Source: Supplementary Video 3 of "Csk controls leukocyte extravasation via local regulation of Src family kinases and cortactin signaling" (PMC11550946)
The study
The authors ask whether Csk, a kinase that inactivates Src family kinases, matters in endothelial cells for vascular permeability and for leukocyte passage out of blood vessels. They use mice with inducible endothelial Csk deletion, some of which also lack cortactin, an actin-regulating Src substrate, plus cultured endothelial cells.

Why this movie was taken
It illustrates intravital microscopy of a postcapillary venule in the cremaster muscle of an anaesthetised CttnKO/Csklox/lox mouse: cortactin is knocked out, and the floxed Csk gene is not deleted (no Cre). It is the comparison animal for cortactin-knockout mice with endothelial Csk deletion. Mice had tamoxifen daily for 5 days, then intrascrotal IL-1β 4 h before the muscle was prepared. Single greyscale panel, upright microscope, 40x objective; no fluorescent marker is mentioned. Recorded at 10 frames/s according to the caption; no clock is printed, and about half of the file's 599 frames are repeats. Scale bar 25 µm.

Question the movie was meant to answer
How do leukocytes behave inside and around an inflamed venule in a mouse without cortactin but with Csk intact?

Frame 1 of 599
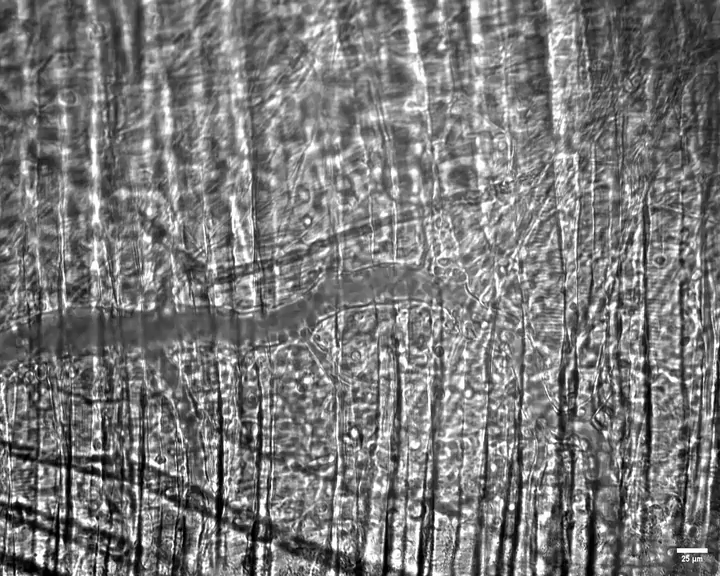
A postcapillary venule, about 30-35 µm wide, drains blood through cremaster muscle, whose fibres cross it and show sarcomere striations in places. Venules like this are the main exit for leukocytes. IL-1β activates the endothelium to display selectins, ICAM-1 and VCAM-1, so leukocytes leave the stream, roll, arrest, crawl and squeeze through the wall, mostly between endothelial cells.

Endothelial Src kinases help control that last step by phosphorylating junctional and actin-linked proteins, and Csk restrains them. Cortactin, a Src substrate, supports the actin beneath junctions and ICAM-1 clusters; in earlier work its loss made venules leakier, yet rolling was faster and fewer leukocytes adhered and emigrated. This animal lacks cortactin but keeps Csk, so it gives the baseline against which added endothelial Csk loss can be judged.

Now the vessel is open and filled with blood. Its lumen is an almost even grey, probably because red cells move too fast to resolve, though one frame cannot prove flow. Few leukocytes stand out along the wall. Small round cells lie in the tissue, especially below the venule; some may be emigrated leukocytes, but without a marker resident cells are equally possible, and when they arrived is unknown.

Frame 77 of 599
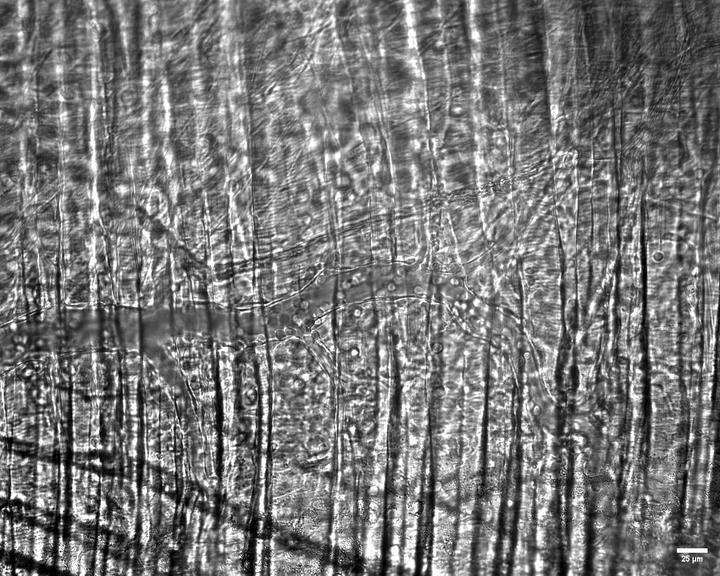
Leukocytes are rolling slowly along the venule wall in large numbers. Round cells about 7-8 µm across come into view by frame 14 as the vessel walls sharpen, so their appearance is a refocus onto the vessel, not sudden recruitment. Over the 7.6 s that follow from the start at 10 frames/s, individual cells can be followed: they move from the tributary beyond the bend, through the curved segment and past the branch point to the far end, which is therefore downstream. Moving cells in the bend cover mostly 2-4 µm/s, those in the tributary about 2-7 µm/s.

Blood in mid-stream is too fast to resolve, so cells this slow must be braked by the endothelium. Selectins usually catch them, and leukocyte integrins binding ICAM-1 can slow them further (PMC8417109); the movie does not show which bonds act here. Cortactin is thought to support ICAM-1 clustering during slow rolling and arrest (PMC9139066), yet slow rolling clearly persists without it. A few cells near the branch point and the vessel junction hardly move and may be arrested. No cell is seen crossing the wall.

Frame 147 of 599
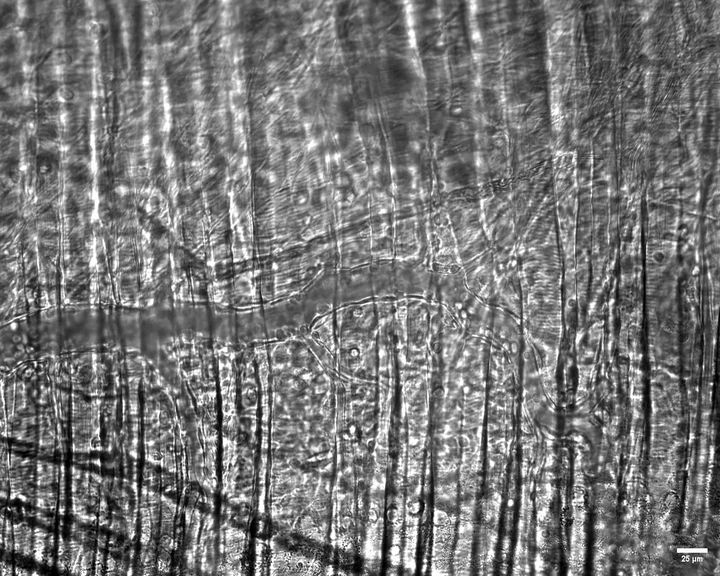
Leukocytes keep rolling through the venule although many become hard to see late in this 7 s interval. Cells in the bend advance downstream at about 2-4 µm/s and those at the far end at about 2-5 µm/s, in the same direction as before, so the groups there are changing membership as well as fading. In the tributary they travel faster, mostly 4-11 µm/s, and slow as they reach the junction with the bend.

Near the end even grey blood fills the bend and its side walls sharpen while round cells fade, because the view moves from the near or far wall to mid-stream. Faint moving cells can still be followed through that change, so mass detachment is unlikely. Slower travel past the junction could reflect lower wall shear in the wider venule or stickier endothelium; neither was measured.

A few cells at the branch point keep their places. One bright tissue cell below the bend does not migrate detectably, as expected over seconds. No cell crosses the wall, and the apparent drop in leukocytes should not be read as an effect of cortactin loss.

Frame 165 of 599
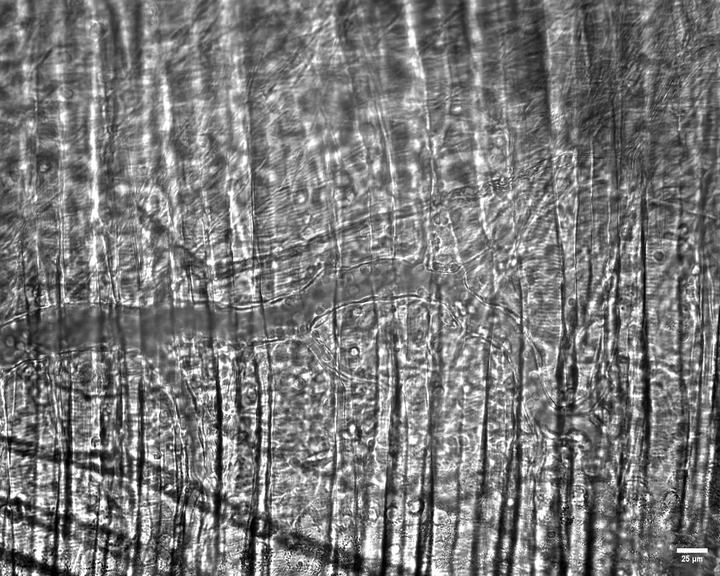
Leukocytes are still rolling on the venule wall, only less clearly seen. Over 1.8 s faint round cells at the far end and in the bend creep downstream, mostly at about 2-4 µm/s, while cells at the branch point hardly move. Their visibility flickers between neighbouring frames because the tissue shifts in depth about every 0.6 s, a rhythm that would fit breathing in an anaesthetised mouse. Adhesion and release would not alternate so regularly, so the flicker is not detachment.

The narrow vessel running obliquely above the bend holds a chain of small bodies, probably red cells in a capillary. Their pattern differs from frame to frame, which suggests perfusion, though the depth changes blur any direction.

The bright cell below the bend and a dark round cell among the fibres beyond it keep their places. Interstitial crawling, typically some micrometres per minute, would be undetectable over so short a time, so neither can be called immobile. No leukocyte is seen crossing the wall.

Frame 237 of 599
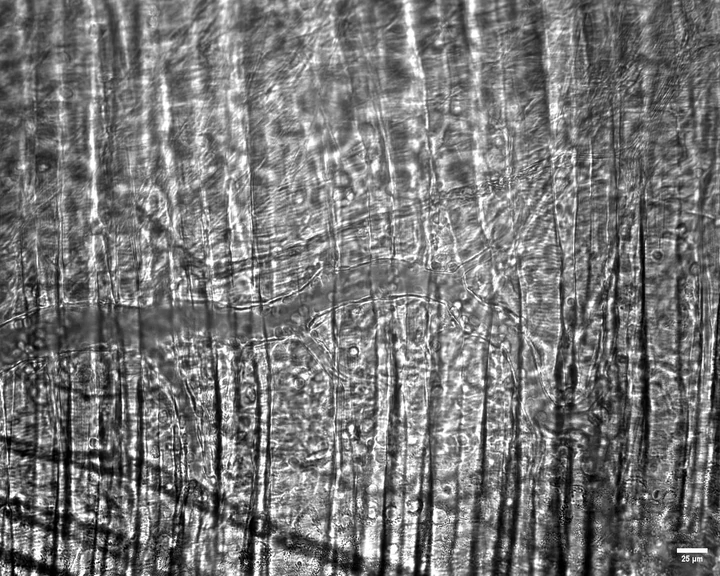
The leukocyte group at the far end is mostly a stream of slow rollers, not one fixed cluster. During these 7.2 s cells arrive along the wall from the middle stretch, pass this site at about 2-6 µm/s and leave downstream, so new cells keep replacing those that go. One or two bodies near the lower wall stay in the same spot while others pass them; those may be arrested leukocytes or cells just outside the endothelium.

In the bend and at the branch point faint cells also move downstream, mostly at 2-4 µm/s, even where shifting depth dims them. In the tributary moving cells reach about 4-10 µm/s. Such speeds are far below that of the unresolved blood stream, as expected when bonds with selectins, and perhaps ICAM-1, form and break in turn.

Endothelium without cortactin therefore still supports slow rolling, while firm arrest is less common or less certain here. Even grey blood fills the lumen and the side branch near the group. The bright tissue cell below the bend has not moved, and no cell crosses the wall.

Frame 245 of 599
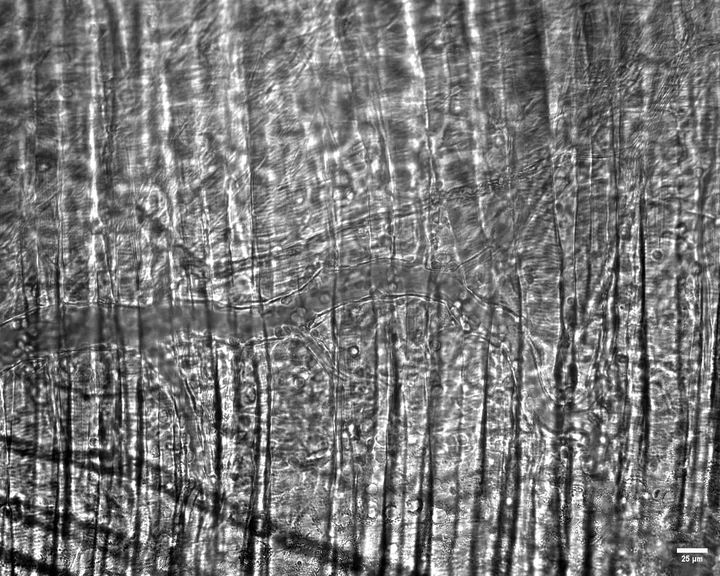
Some leukocytes hold still where the tributary meets the venule while others roll past. Two or three bright round bodies along the inner wall of the junction keep their places to within about 2 µm over this 0.8 s interval, so they are probably arrested, presumably through integrins, or lie just outside the endothelium; a side view of the wall cannot separate the two.

Other cells are moving: near the junction about 4-6 µm/s and at the far end about 4-7 µm/s, always downstream. Over 0.8 s that is only 3-6 µm, less than one cell diameter, so a cell that seems nearly fixed between two frames is not necessarily adherent.

Rolling and apparent arrest thus occur side by side without cortactin. Faint cells show somewhat more clearly in the curved segment, within the flicker already put down to depth, so this is not new recruitment. The lumen stays evenly grey and open, and no cell crosses the wall.

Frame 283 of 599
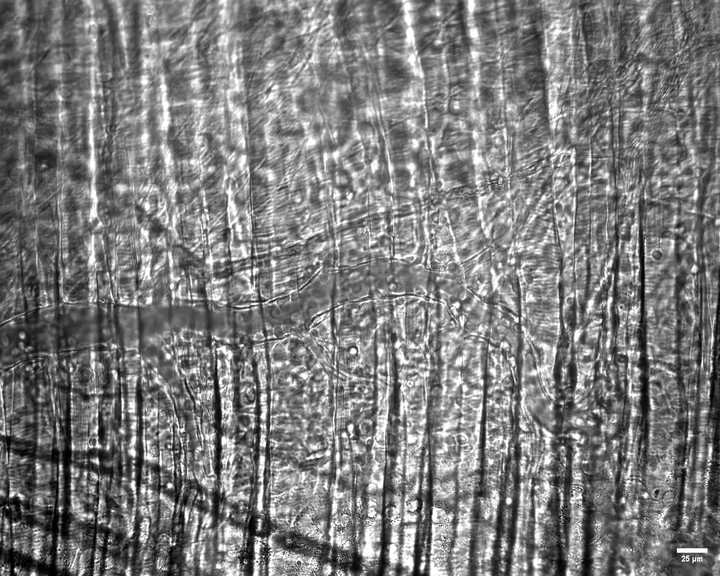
At the vessel junction the brightest body on the inner wall stays in place for this whole 3.8 s interval, so it is probably an arrested leukocyte, or a cell just outside the endothelium. It blurs and sharpens with depth but does not shift, whereas a cell rolling at the speeds seen around it would have moved 8-20 µm.

Around it leukocytes keep travelling. They come through the tributary mostly at 5-11 µm/s, roll through the bend at about 3-6 µm/s and leave past the far end at about 2-5 µm/s. The far group changes as cells roll through it, so its dimming is partly turnover and partly depth. Many faint round outlines in the bend are members of the same moving population.

Most visible leukocytes therefore still roll and few look arrested, which would fit weaker ICAM-1-dependent adhesion without cortactin, but one animal cannot show that this differs from normal. The main lumen stays open, the bright tissue cell holds its place, and no transmigration is visible.

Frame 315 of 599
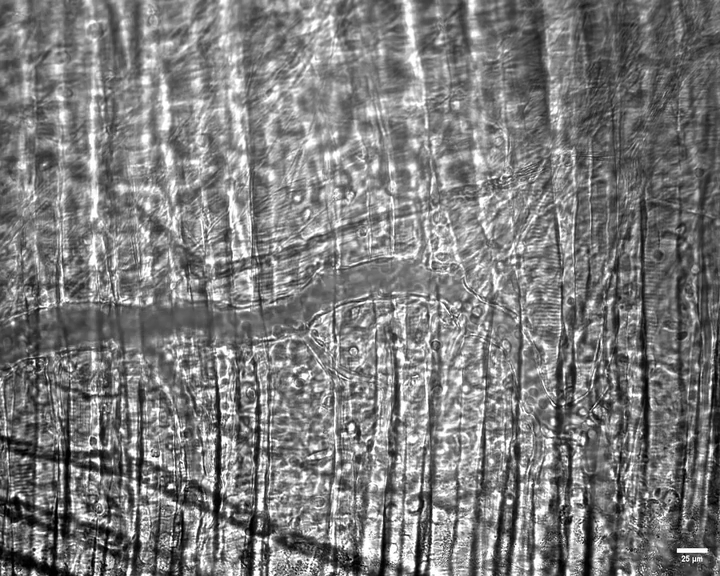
Leukocytes go on rolling downstream while the view sinks to mid-vessel. In the earlier part of this 3.2 s interval cells at the far end move at about 2-5 µm/s, those in the bend at about 3-7 µm/s, and those entering from the tributary at about 4-10 µm/s. Toward the end most round cells at the far end and in the bend fade together as the branch walls and the muscle striations beyond the bend sharpen. A simultaneous fade in separate segments fits loss of focus on the wall; rolling cells leaving would drop out one by one and downstream.

This mid-depth view shows the venule open along its length, filled with even grey blood and not obstructed by leukocytes. A few round bodies stand out along the outer wall of the bend, near a small branch. They could be wall-bound leukocytes seen side-on or cells just outside the endothelium, and their appearance with the depth change is not evidence of arrival. The tissue cell below the bend loses its bright centre without moving. No transmigration is visible.

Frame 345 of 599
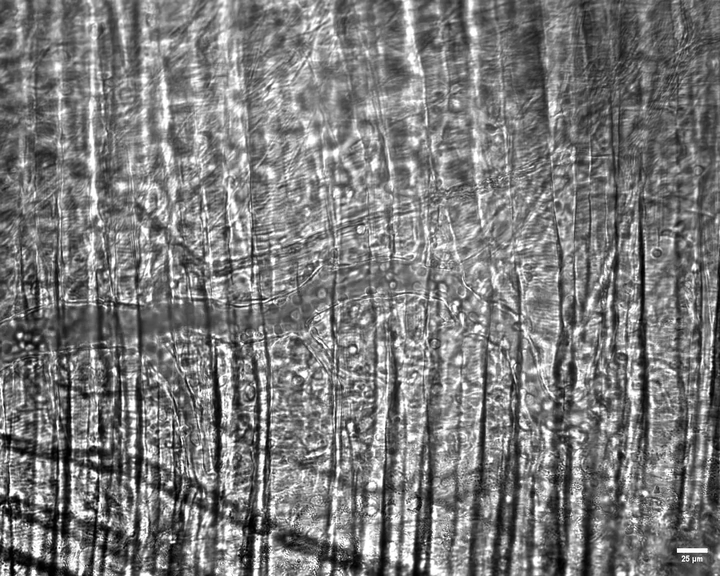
Rolling leukocytes come back into view as the focus returns toward the vessel wall. Round cells reappear at the far end within about a second, in a stretch they occupied before, but most are not parked there: over this 3 s interval they advance downstream at about 2-7 µm/s, spacing out and slowing as they go. One or two near the lower wall stay put and may be arrested.

Cells in the bend and near the branch point also return and creep along, mostly at about 2-3 µm/s. Faint ones can be followed in the middle stretch too, so that stretch is not free of leukocytes; they are simply harder to see against the deeper blood column. In the tributary several cells are entering the field and rolling toward the junction, mostly at 3-8 µm/s.

Return in several segments at once, while the tissue cell below the bend regains its bright centre without moving, supports a depth change and not a burst of recruitment. No transmigration is visible.

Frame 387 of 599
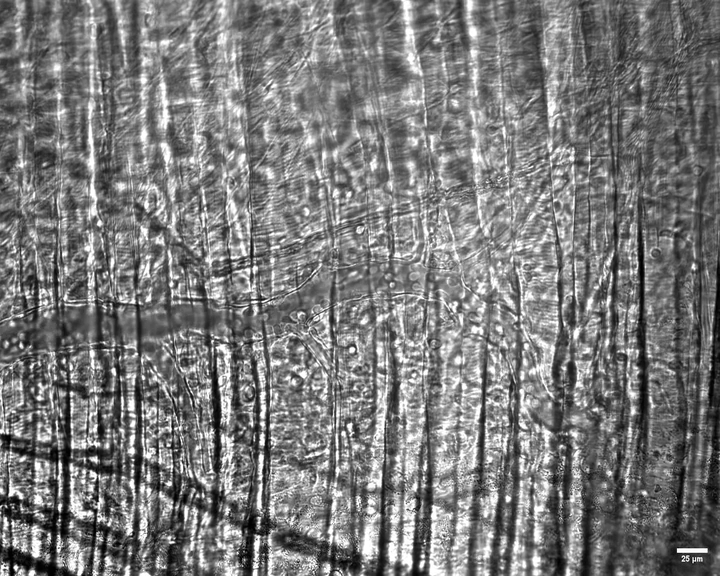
A leukocyte slows down and probably arrests at the branch point. It rolls in from the bend at about 8 µm/s, loses speed over roughly 2 s, and by the end creeps at less than 1 µm/s beside a round cell already sitting at the mouth of the small branch; it covers about 23 µm in this 4.2 s interval. Such braking is what is expected when engaged integrins hold a rolling cell more firmly, here without cortactin. Slow, disturbed flow at the branch could also help.

Meanwhile four or five leukocytes roll in loose file through the tributary toward the junction, mostly at 8-12 µm/s. Their passage explains why bright bodies there give way to more even grey blood. At the far end cells continue downstream, mostly at 3-6 µm/s, and slow further: one advances only about 10 µm in 4 s.

The leukocytes are thus a moving population with occasional arrest. The main lumen stays open, the tissue cell below the bend holds its place, and no transmigration is visible.

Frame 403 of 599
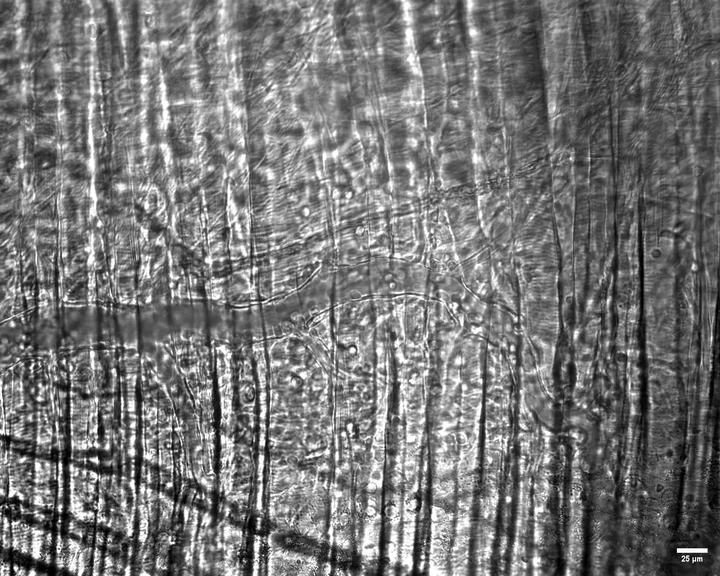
Leukocytes from the tributary are reaching the junction with the bend. They still travel at about 8-11 µm/s in the tributary and slow to around 5-6 µm/s near the junction, which clears the upstream part of that vessel so it can be followed as one tube of even grey blood. No leukocyte plugs either vessel.

In the bend two behaviours lie side by side. A ring-like leukocyte rolls about 10 µm downstream during this 1.6 s interval, near 6 µm/s, while one bright round body close to its path does not move at all. The fixed body is probably an arrested leukocyte, unless it lies just above or below the vessel.

At the branch point the cell that slowed earlier stays beside its neighbour, moving only a micrometre or two by the time it is last distinct, which supports arrest. Far-end cells continue at about 2-4 µm/s. Fading of some round cells in the bend fits a small depth change together with onward rolling. No transmigration is visible.

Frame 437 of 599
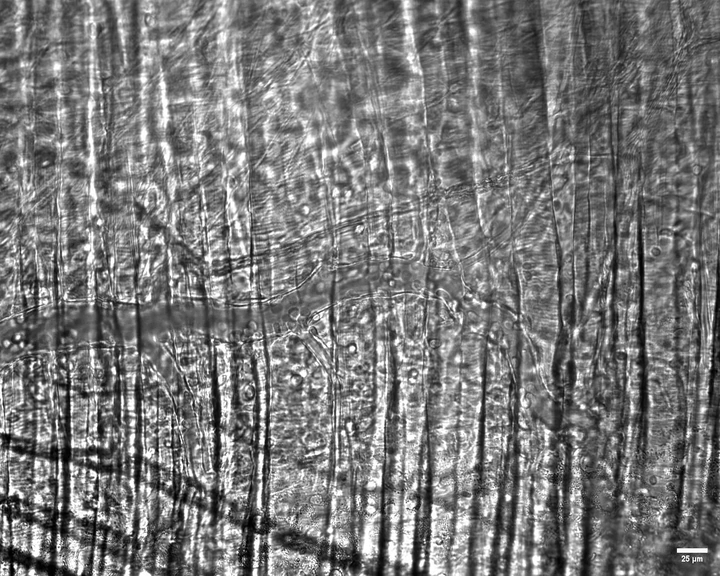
The file of leukocytes from the tributary arrives at the vessel junction. Bright bodies become more distinct along the wall there because cells have rolled in, mostly at 5-8 µm/s in this 3.4 s interval. Some pass on toward the outer wall of the bend, while others slow near the junction.

In the bend one bright round body still has not shifted, so it has now stayed put for about 5 s while rollers passed it. That strengthens the case for firm arrest, presumably through integrins, although a cell just outside the endothelium would look the same.

At the far end the appearances and disappearances are mainly rolling cells coming through at about 2-5 µm/s and leaving downstream, with one or two bodies near the lower wall that remain. Cells near the branch point are slow or still. Arrival, slow rolling, a few apparent arrests and departure therefore run together in this cortactin-deficient venule. The lumen stays open, the bright tissue cell below the bend holds its place, and no transmigration is visible.

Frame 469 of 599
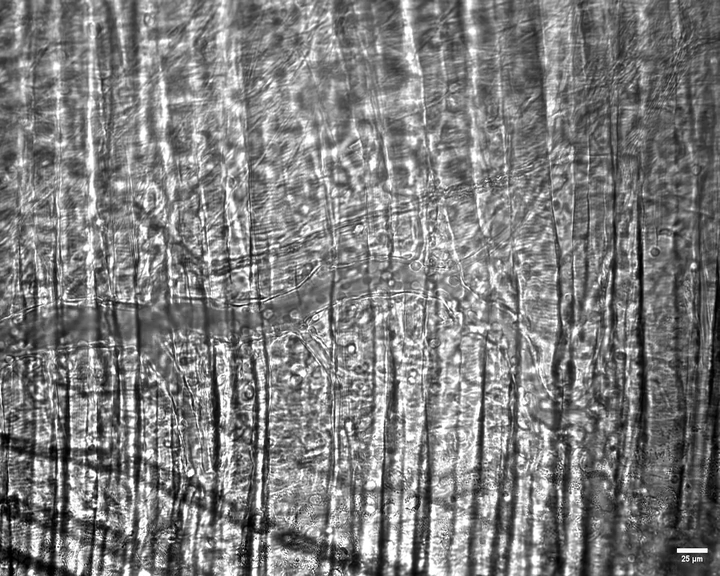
Leukocytes that arrived from the tributary now roll on from the junction into the bend, several of them along its outer wall. The leading ones move at about 10-12 µm/s as the interval begins and slow to a few micrometres per second near the small branch, where they stand out as rings. Their appearance there is therefore mainly arrival, although the depth also affects how clearly they show.

The bright body in the bend still holds its place, so arrest remains its likeliest state. Past the branch point leukocytes leave toward the middle stretch, some at 5-9 µm/s, faster than is usual there; they may have met fewer or weaker bonds.

At the far end cells roll through at about 2-4 µm/s early in this 3.2 s interval. They are gone from view by the end as the nearby side walls sharpen and even grey blood fills that segment, so both onward rolling and loss of focus contribute. The lumen stays open, the tissue cell below the bend holds its place, and no transmigration is visible.

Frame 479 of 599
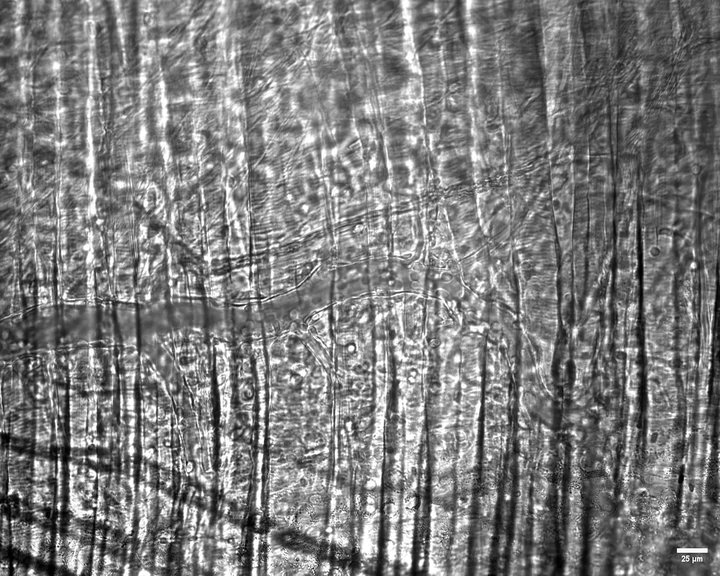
Leukocytes keep rolling although the venule looks almost unchanged over this 1 s interval. Near the outer wall, where the bend meets the small branch, one round cell advances about 4 µm downstream, so it is rolling slowly and is not held. Others move past the branch point toward the middle stretch at about 5-7 µm/s, and one in the tributary travels near 14 µm/s, the fast end of what is seen here.

The side walls at the far end remain sharp, so the view there is at mid-depth and its wall cells cannot be judged. The bright body in the bend stays fixed. Rolling and apparent arrest therefore still coexist, with the distance covered in a second often less than a cell diameter.

Small dark bodies that change position over the muscle well beyond the bend shift too fast for interstitial crawling, and are more likely drifting in the fluid over the tissue. The tissue cell below the bend does not move, and no transmigration is visible.

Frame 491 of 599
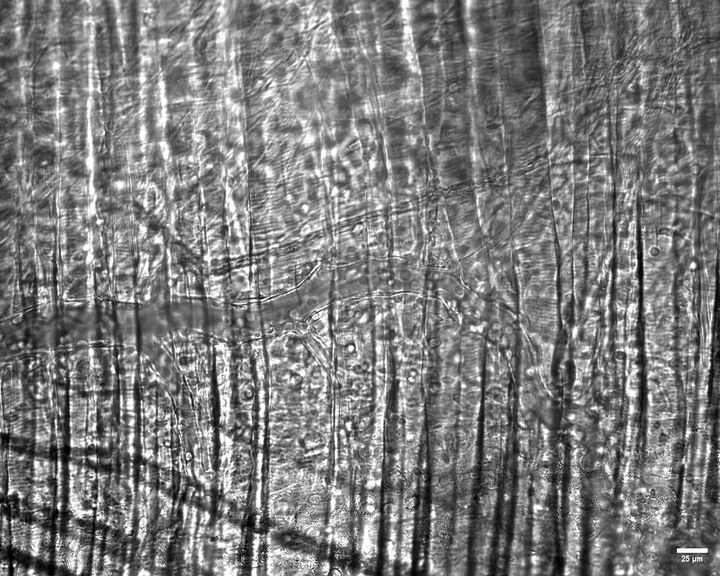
Rolling continues through this 1.2 s interval. The leukocyte near the outer wall at the end of the bend moves on by about 6 µm, near 5 µm/s, carrying it into the bend; this helps explain why rings by the wall become harder to pick out while round outlines appear farther along the lumen. The muscle around the bend also changes sharpness, so some of the fading is depth.

In the tributary further leukocytes roll toward the junction, mostly at 5-11 µm/s, so the supply has not stopped. Cells leaving the branch point for the middle stretch travel at about 4-7 µm/s. The bright body in the bend is still fixed, as are one or two cells at the mouth of the small branch, and these remain the best candidates for firm adhesion.

The lumen stays open and filled with blood. At the far end the grey is slightly mottled, too faint to say much about wall cells. The tissue cell below the bend and the dark round cell among the fibres hold their places, and no transmigration is visible.

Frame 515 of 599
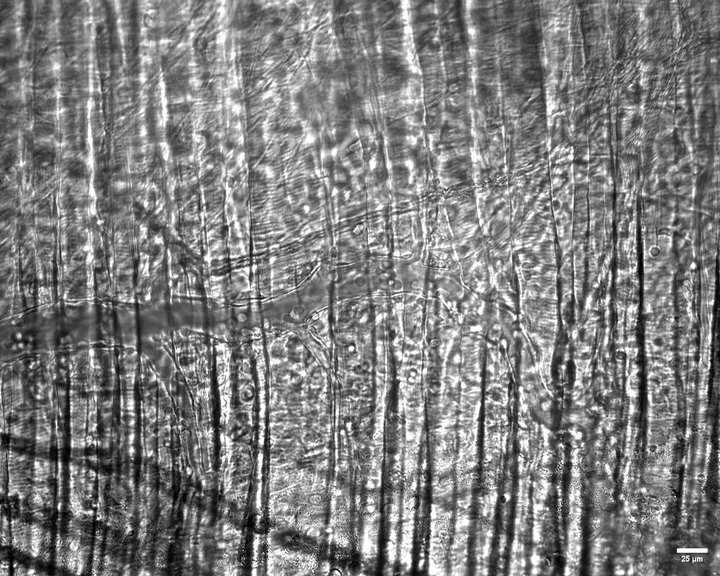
Leukocytes are again visible rolling at the far end, where the grey was only mottled before. Over this 2.4 s interval bright round cells there advance downstream at about 3-4 µm/s, so the group is renewed by passing cells and not simply refocused, although a fixed body near the lower wall also shows again.

In the tributary leukocytes roll toward the junction, typically 5-10 µm/s with one near 11 µm/s, and slow after entering the venule: moving cells in the bend and middle stretch cover about 2-4 µm/s. A bright body seen in that vessel therefore fits one of a continuing supply. Slower travel in the wider venule might reflect lower wall shear or more adhesion molecules there.

A few cells at the branch point hold their places. Slow rolling thus remains the commonest interaction with this cortactin-deficient endothelium. The middle stretch looks evenly grey at first glance but carries faint rolling cells, the bright tissue cell below the bend holds its place, and no transmigration is visible.

